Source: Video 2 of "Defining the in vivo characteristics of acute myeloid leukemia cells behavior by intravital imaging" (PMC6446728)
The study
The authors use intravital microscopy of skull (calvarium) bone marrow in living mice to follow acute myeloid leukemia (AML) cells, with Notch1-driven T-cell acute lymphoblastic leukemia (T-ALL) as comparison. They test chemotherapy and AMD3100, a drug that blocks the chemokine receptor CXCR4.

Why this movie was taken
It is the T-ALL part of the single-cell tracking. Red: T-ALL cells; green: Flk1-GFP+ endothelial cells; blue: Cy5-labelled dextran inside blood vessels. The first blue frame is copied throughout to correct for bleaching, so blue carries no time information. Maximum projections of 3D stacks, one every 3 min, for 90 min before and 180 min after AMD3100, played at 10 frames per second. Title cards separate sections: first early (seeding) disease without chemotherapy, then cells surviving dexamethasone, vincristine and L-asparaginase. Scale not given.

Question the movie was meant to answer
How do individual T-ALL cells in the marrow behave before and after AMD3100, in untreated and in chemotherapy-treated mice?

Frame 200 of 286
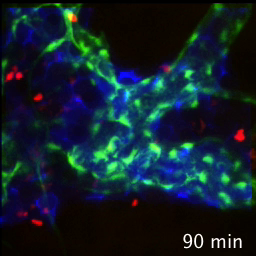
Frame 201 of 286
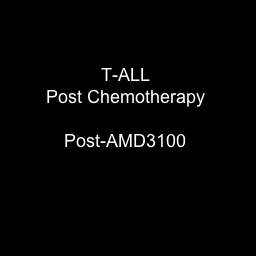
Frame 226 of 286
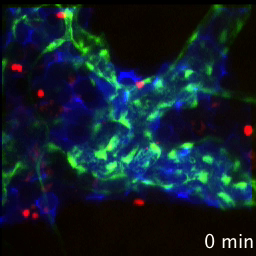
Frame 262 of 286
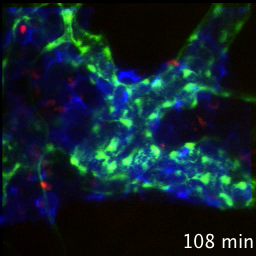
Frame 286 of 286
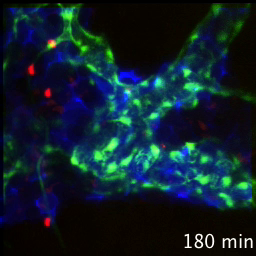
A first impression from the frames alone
Chemotherapy survivors stop briefly after AMD3100 and then crawl fast again, while untreated cells stay slow for three hours. Seen: survivors hold position to about 36 min after the drug (frames 226-238), then thin out. Fast-moving bright cells are present again from about 138 min (frame 272 on). Untreated cells remain slow to 186 min. Known: AMD3100 is a reversible CXCR4 antagonist. Inference: survivors may regain motility through higher CXCR4, other chemokine receptors or integrins. Alternatively, unarrested cells may have replaced the arrested ones, or drug exposure may have differed between mice. The background does not predict a difference in duration.

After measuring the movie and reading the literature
Leukaemia cells pause after drug, then leave
In one chemotherapy-treated mouse field, six of eight leukaemia cells seen at the start sat still for about the first half hour filmed after a CXCR4-blocking drug, five of those six moved again at 36-60 minutes and all were gone from view by 75 minutes, but two other filmed chemotherapy fields did not show the same pattern.

First, what failed or is missing. Replication came out against the claim: 0 of 2 other chemotherapy fields repeat the pause and restart, and 0 of 2 other untreated fields repeat the unbroken slowness. Vehicle injection, CXCR4 occupancy and CXCR4 level on these cells cannot be tested here.

CXCR4 helps hold leukaemia cells in marrow; the paper shows that AMD3100 slows T-ALL cells and mobilises some. The first reader proposed that survivors pause briefly and crawl again, whereas untreated cells stay slow.

The pause is real in this field. Median step fell from 4.06 px before drug to 0.3-0.7 px in the first 45 min filmed; 0 of 63 thirty-min windows were confined before, 27 of 38 after. It is not universal: 6 of 8 starting cells paused, one kept moving and one was soon lost. Drift was at most 0.3 px and dim stationary objects stayed in focus.

Five of six paused cells restarted at 36-60 min, not 138 min. Four of six more than doubled their step (p=0.0026 for the group, split chosen afterwards). Two restarters sit at the frame edge. All six tracks ended by 75 min; one was seen reaching a vessel. The late fast cells are new tracks, with 0 of 6 linked to paused cells. The original story therefore joins two sets of cells.

The untreated field stayed at 0.38-0.67 px in every bin to 186 min, although 3 of 10 individual cells sped up. In s007, survivors were mobile at 15-45 min and slower afterwards, the reverse order. In s005, 3 of 6 survivors sped up, but so did 3 of 6 untreated cells there and 4 of 8 in s007. s005 contains vessel cells and is a weaker test; s007 needed freeze-frames removed. AML chemo cells in s002 were also slower after drug, without restart in the bins seen.

The cheapest account, inferred, is drug slowing followed by departure and turnover in a sparse field. A handling or anaesthesia transient is not excluded. Higher CXCR4 on survivors is not supported by Figure 2c.

The source paper is the nearest known result; it pools three hours, and I saw no speed-versus-time plot. Figures 1 and 4 were read by caption only. Its superdiffusive MSD might partly reflect restart and exit; untested. Searches found no published pause and restart. What remains new is a time course in six cells of one field, unreplicated.

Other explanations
(a) Handling, injection or anaesthesia transient that wears off: ~20%. For: near-simultaneous restart in separated cells; no vehicle control in the movies or text read. Against: the untreated field stays slow for 3 h after the same procedure. Untested for this mouse.
(b) A time-limited CXCR4 arrest, or escape through another receptor, peculiar to survivors: ~10%. For: the same cells restart (5 of 6); the pooled MSD turns superdiffusive only in chemoresistant T-ALL after drug; 3 of 6 s005 chemo cells also speed up (mean 2.09 to 3.03 px). Against: s007 chemo runs the other way (median 2.45-3.25 px at 15-45 min, 0.85-1.13 px at 45-75 min; 4 starting cells 3.18 to 1.32 px); untreated cells speed up too in s005 (3 of 6) and s007 (4 of 8, 1.63 to 2.74 px); quoted half-life 3.6 h outlasts the pause.
(c) Chance in few cells: ~13%. Six cells, one field, post hoc split.
(d) Drift, focus or frozen frames: <2%, rejected.

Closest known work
Nearest: PMC6446728 (source, opened). Same cells, drug and movie; reports slowing, mobilisation and superdiffusive motion. Left as new: only the within-field time course (5 of 6 paused cells restart, one field), unreplicated. PMC4671917 (opened): commentary on CXCR4 in T-ALL citing intravital work (Pitt 2015, not opened) on T-ALL contact with CXCL12 niches; no AMD3100 time course. PMC4452517 (passages opened): AMD3100 lowers marrow and raises blood CCR2+ monocytes at 2 h, with a model in which CXCR4 signalling immobilises cells; no tracking under the drug in those passages. PMC11186632 (passages opened): plasma-cell motility in marrow; no AMD3100 passage returned. PMC8115334 (abstract only): plerixafor lets CXCR4 internalise; possible mechanism, no motility. Eight searches found no pause-then-restart after AMD3100 in leukaemia; open-access coverage only.

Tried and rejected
Frozen or repeated frames, drift and splice offset: rejected for the main movie. Late fast cells as recovered paused cells: 0 of 6 linked. First pass on s007 was invalid because annotation freeze-frames gave zero steps; repeated without duplicates. s005 includes vessel cells, so it is a weaker test. A check stopped on a missing key, rerun as a check. Higher CXCR4 on survivors: not supported. AML as a clean negative: not fully clean, since in s002 the chemo field is also slower after drug (median 1.07 px before, 0.55-0.73 px in bins to 120 min), although the paper finds no overall AML change. No micrometre calibration.

